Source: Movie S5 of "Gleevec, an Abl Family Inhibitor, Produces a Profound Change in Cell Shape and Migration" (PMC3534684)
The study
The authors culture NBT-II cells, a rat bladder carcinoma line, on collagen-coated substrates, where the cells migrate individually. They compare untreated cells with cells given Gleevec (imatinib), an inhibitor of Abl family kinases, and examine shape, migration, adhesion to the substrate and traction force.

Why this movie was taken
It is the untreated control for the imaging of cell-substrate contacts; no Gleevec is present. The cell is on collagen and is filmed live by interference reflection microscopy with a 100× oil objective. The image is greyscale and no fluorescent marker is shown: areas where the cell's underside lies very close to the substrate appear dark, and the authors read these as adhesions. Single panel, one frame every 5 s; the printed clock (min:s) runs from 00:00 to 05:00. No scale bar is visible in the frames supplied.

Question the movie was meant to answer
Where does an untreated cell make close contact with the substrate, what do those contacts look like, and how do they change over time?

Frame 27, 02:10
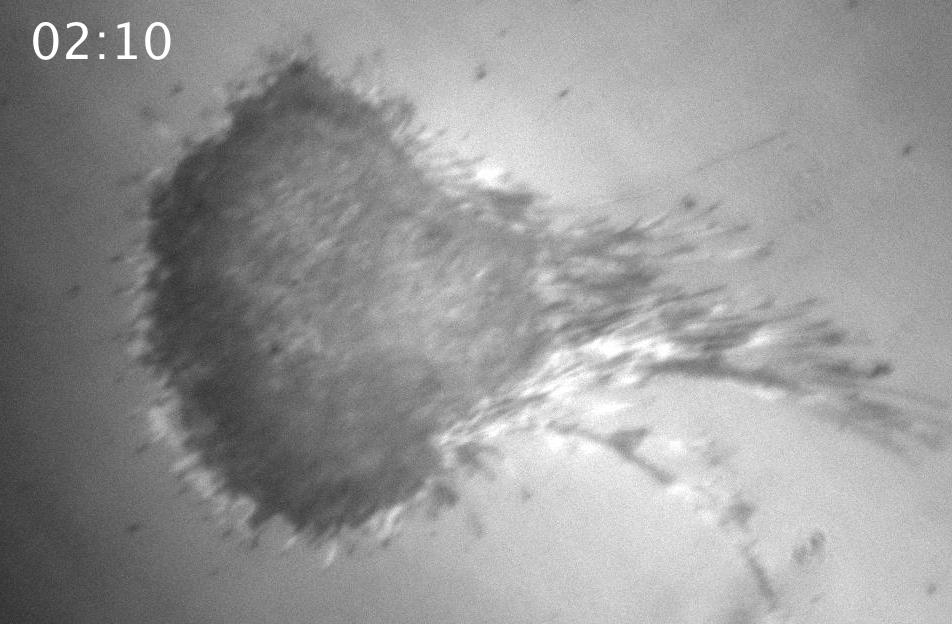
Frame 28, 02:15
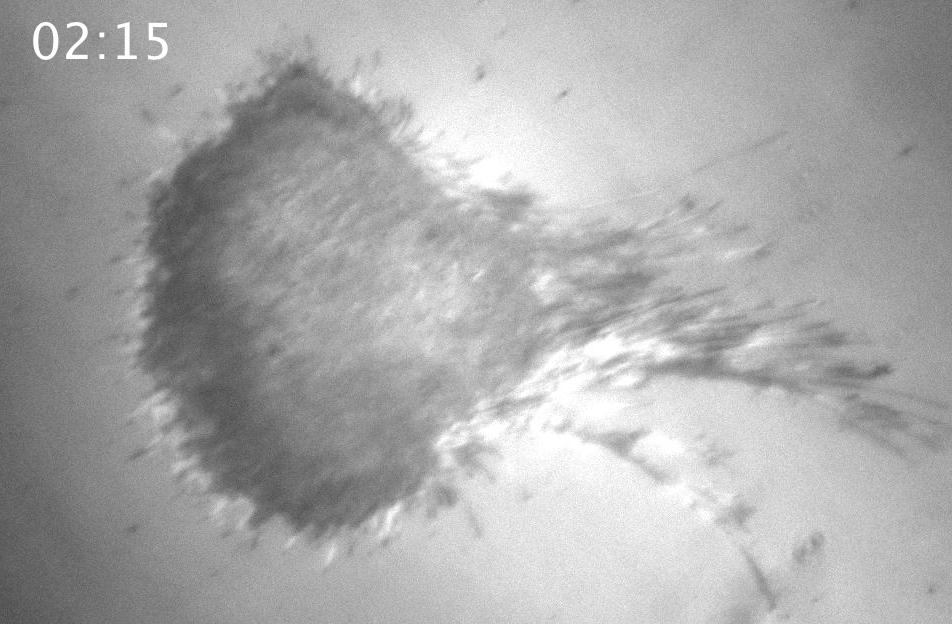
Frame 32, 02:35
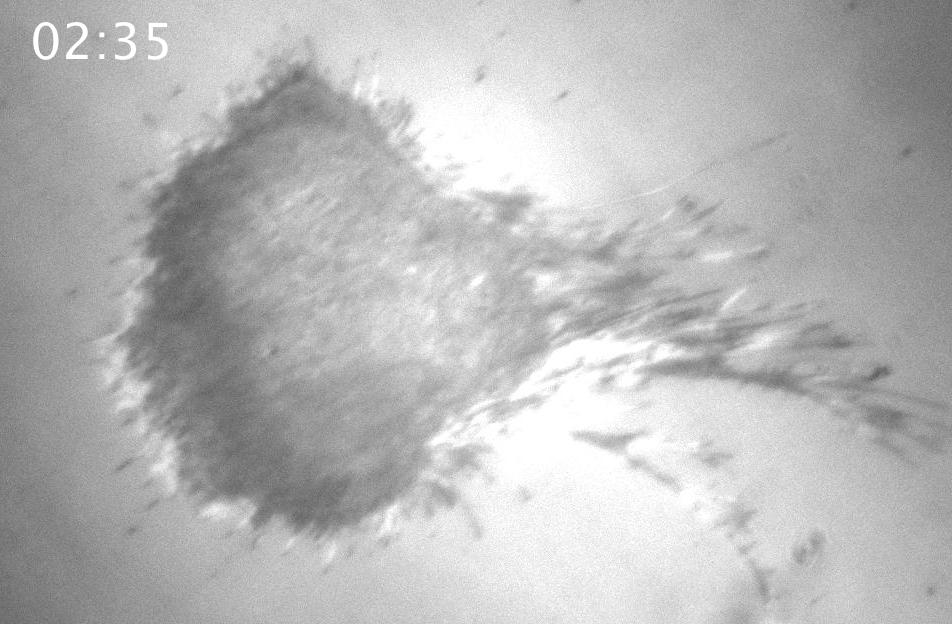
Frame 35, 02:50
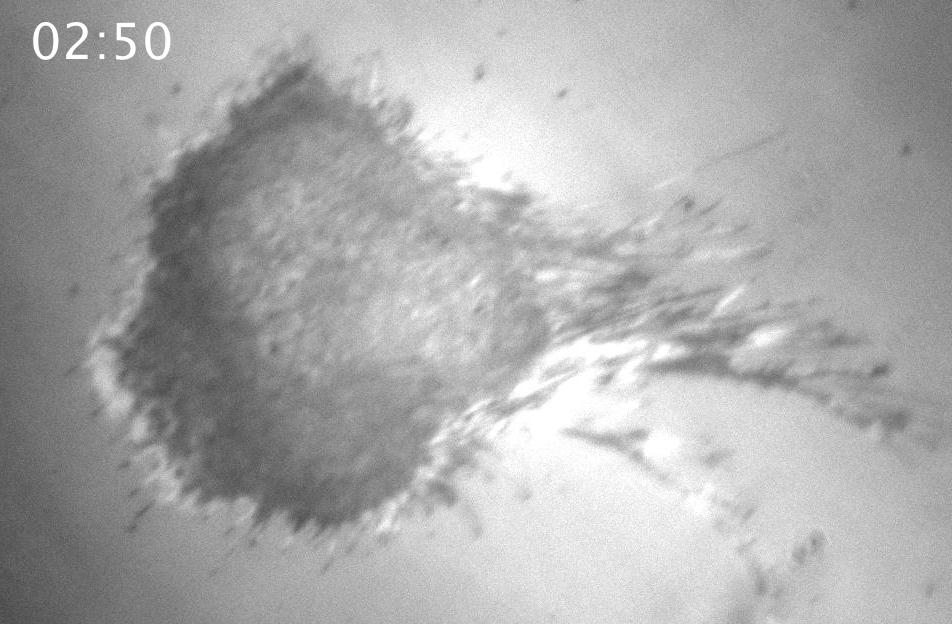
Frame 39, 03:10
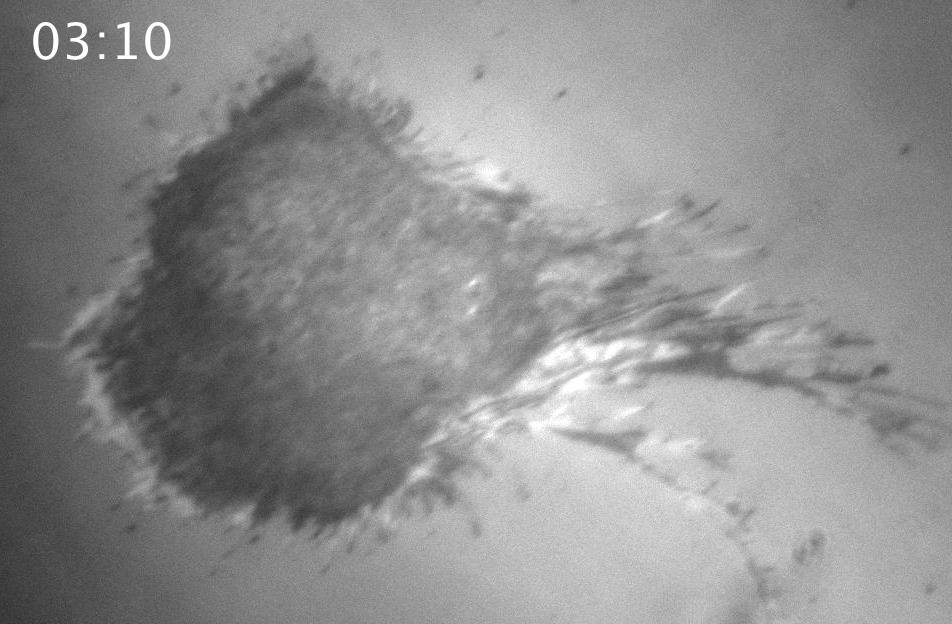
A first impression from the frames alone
One front splits: close contact grows under the lobe while the upper margin loses it and shrinks to a thin rim. Seen: at the start one broad dark band underlies most of the convex margin. From about 02:10 the mid-margin lobe advances and its underside fills in dark. By about 04:00-05:00 the upper band has become a thin smooth rim with spikes left outside it and paler membrane inside, and a concavity separates it from the lobe. The upper contact appears to be lost behind the edge first, with the rim last, so it does not simply retract from outside inward. Inference: the two domains may compete for actin, adhesion components or membrane, or the rim may be a contractile arc carrying tension between two anchored corners. The background does not say that one untreated front would divide this way.

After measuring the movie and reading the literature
One cell front divides into growing and stalled halves
In one untreated cell, part of the front pushes forward and makes new close contact with the surface while the neighbouring part stays put and loses its contact from the inside until a thin rim is left, which looks like ordinary stalling of part of a front and gives no evidence that the two parts compete.

What could not be tested comes first. This is one cell, and there is no second untreated reflection movie, actin or myosin label, or membrane-height measurement. The pattern is seen; its cause is not.

The change itself is real. At the start, close contact forms a broad dark band along most of the convex front. After correction against bare collagen, the upper band narrows on 8 of 10 lines; the lines nearest the notch do not narrow. Blurring early frames to a softer image than the late ones does not reproduce it. Meanwhile the lower and middle sector roughly doubles its contact and footprint.

The first reader was right about the order. On two lines the upper edge barely moves while membrane behind it brightens; only late does one line retreat, by about 10 pixels. The upper sector loses contact without losing much area. Loss in the uppermost part starts earlier than stated, by 1:35-1:55, and the stretch beside the notch gains before it loses.

The proposed causes are not supported. Contact areas trend in opposite directions, but that is two trends in one cell; their rates show no zero-lag relation (r=0.05), detrended areas correlate positively (probably shared illumination noise), and total contact rises rather than being shared out. The rim bows outward, not inward as expected of a contractile cable hung between corners. Competition is not excluded.

A simpler account has a precedent in control movie S1, also one cell. There the middle of a continuous lamella slows, the cell body moves up behind it, and the lamella is used up from behind while lobes above and below persist; later the middle re-extends. I infer that S5 is the same behaviour viewed from below. One measurement speaks against this: underside features in S5 move only 8-15 pixels, less than the band narrows. Local lifting may contribute, or thicker cytoplasm may brighten the signal without release. Three Gleevec movies keep a broad band or lamella; they are not a controlled comparison.

In the passages read, the paper uses S5 only to say that punctate contacts are absent, and Figs 1, 5, 7 and S3 show no front division. Appearing, retracting and taking-over lamellipodia are known (PMC3914813), as are winning and losing fronts. What is left is one reflection record of contact lost from behind under a nearly still edge. The literature search was limited to abstracts and a few opened papers. This is a modest new case of familiar front behaviour.

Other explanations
1. Competition for actin, adhesion components or membrane (about 0.15 as main cause). FOR: dark areas of the two sectors are anticorrelated in level, r=-0.86. AGAINST: two trends in 1 cell; rate of upper loss against lobe growth gives r=0.05 at zero lag, circular-shift p=0.89; total dark area rises 45,200 to 61,400 px by f48-52; U2 loses most as the middle lobe stops. Low power, so not excluded. Needed tests, impossible here: many cells, local Rac activation.
2. Rim as a contractile arc between anchored corners (about 0.1). FOR: smooth dark rim, spikes left outside, slight late retreat at U2. AGAINST: the edge lies 26-46 px outside the tip-notch chord at f61 and outside it throughout, so it bows outward; a cable hung between corners should bow inward (the expectation is established knowledge). Needed test, impossible here: actin and myosin label. Fig 7A-C, one fixed control cell, shows active myosin near the nucleus and little at the front.
3. Focus, flicker or illumination artefact (below 0.05). FOR: real flicker and mild late blur. AGAINST: local normalisation, blur control, and the lobe staying dark in the same frames.
4. IRM brightening from thicker cytoplasm rather than greater membrane-substrate distance (about 0.3, compatible with the best explanation). Reflection at one wavelength cannot separate these.

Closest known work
Nearest opened: PMC3914813 (passages): lamellipodia repeatedly appear and retract, and a stabilised one can take over the direction; cites bulges that split and travel along an edge. Same: unequal fate along one margin without a cue. Differs, and left as new: an IRM record in one cell of contact lost from behind under a nearly still edge while the neighbouring sector gains contact.
PMC3534684 (source, opened): same movie; fragmentation noted for Rho/ROCK-blocked Gleevec cells; no division or contact loss described in S5.
PMC10150694 (opened, passages): neutrophil-like cells with a front split by an obstacle; the losing front slows then retracts, long-range mechanical coupling suggested. Differs: imposed split, other cell type, no contact reading.
PMC4167701 (opened, passages): lamellipodium cycles near filopodial adhesions with IRM; adhesions mature and meet circumferential actin when the edge pauses. Differs: spreading fibroblasts, no opposing sectors.
PMC10482382 (not opened; abstract only): crawling at convex fronts, actin cables at concave fronts. Differs: this rim is convex.

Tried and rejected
Raw brightness was rejected because of flicker. Frame-to-frame and detrended sector correlations were positive (r=0.49 to 0.69), opposite in sign to competition; most likely shared illumination noise, so not used either way. Lagged rate correlation found no zero-lag coupling (r=0.05) and a mild r=-0.41 at 60 s, uncorrected, heavily smoothed, n=1. Single thresholds were replaced by sweeps: U1 and U2 narrow at all of 0.60-0.70, but 0.75 widths are unstable, U1 at 0.70 rebounds to 61 px at f53-55, and U3 shows no net loss. Lines near the notch do not narrow (2 of 10 at 0.65, 4 of 10 at 0.70). Texture tracking did not support a large body advance in S5. S6 band widths were not background-corrected and fluctuate. No pixel size was established.

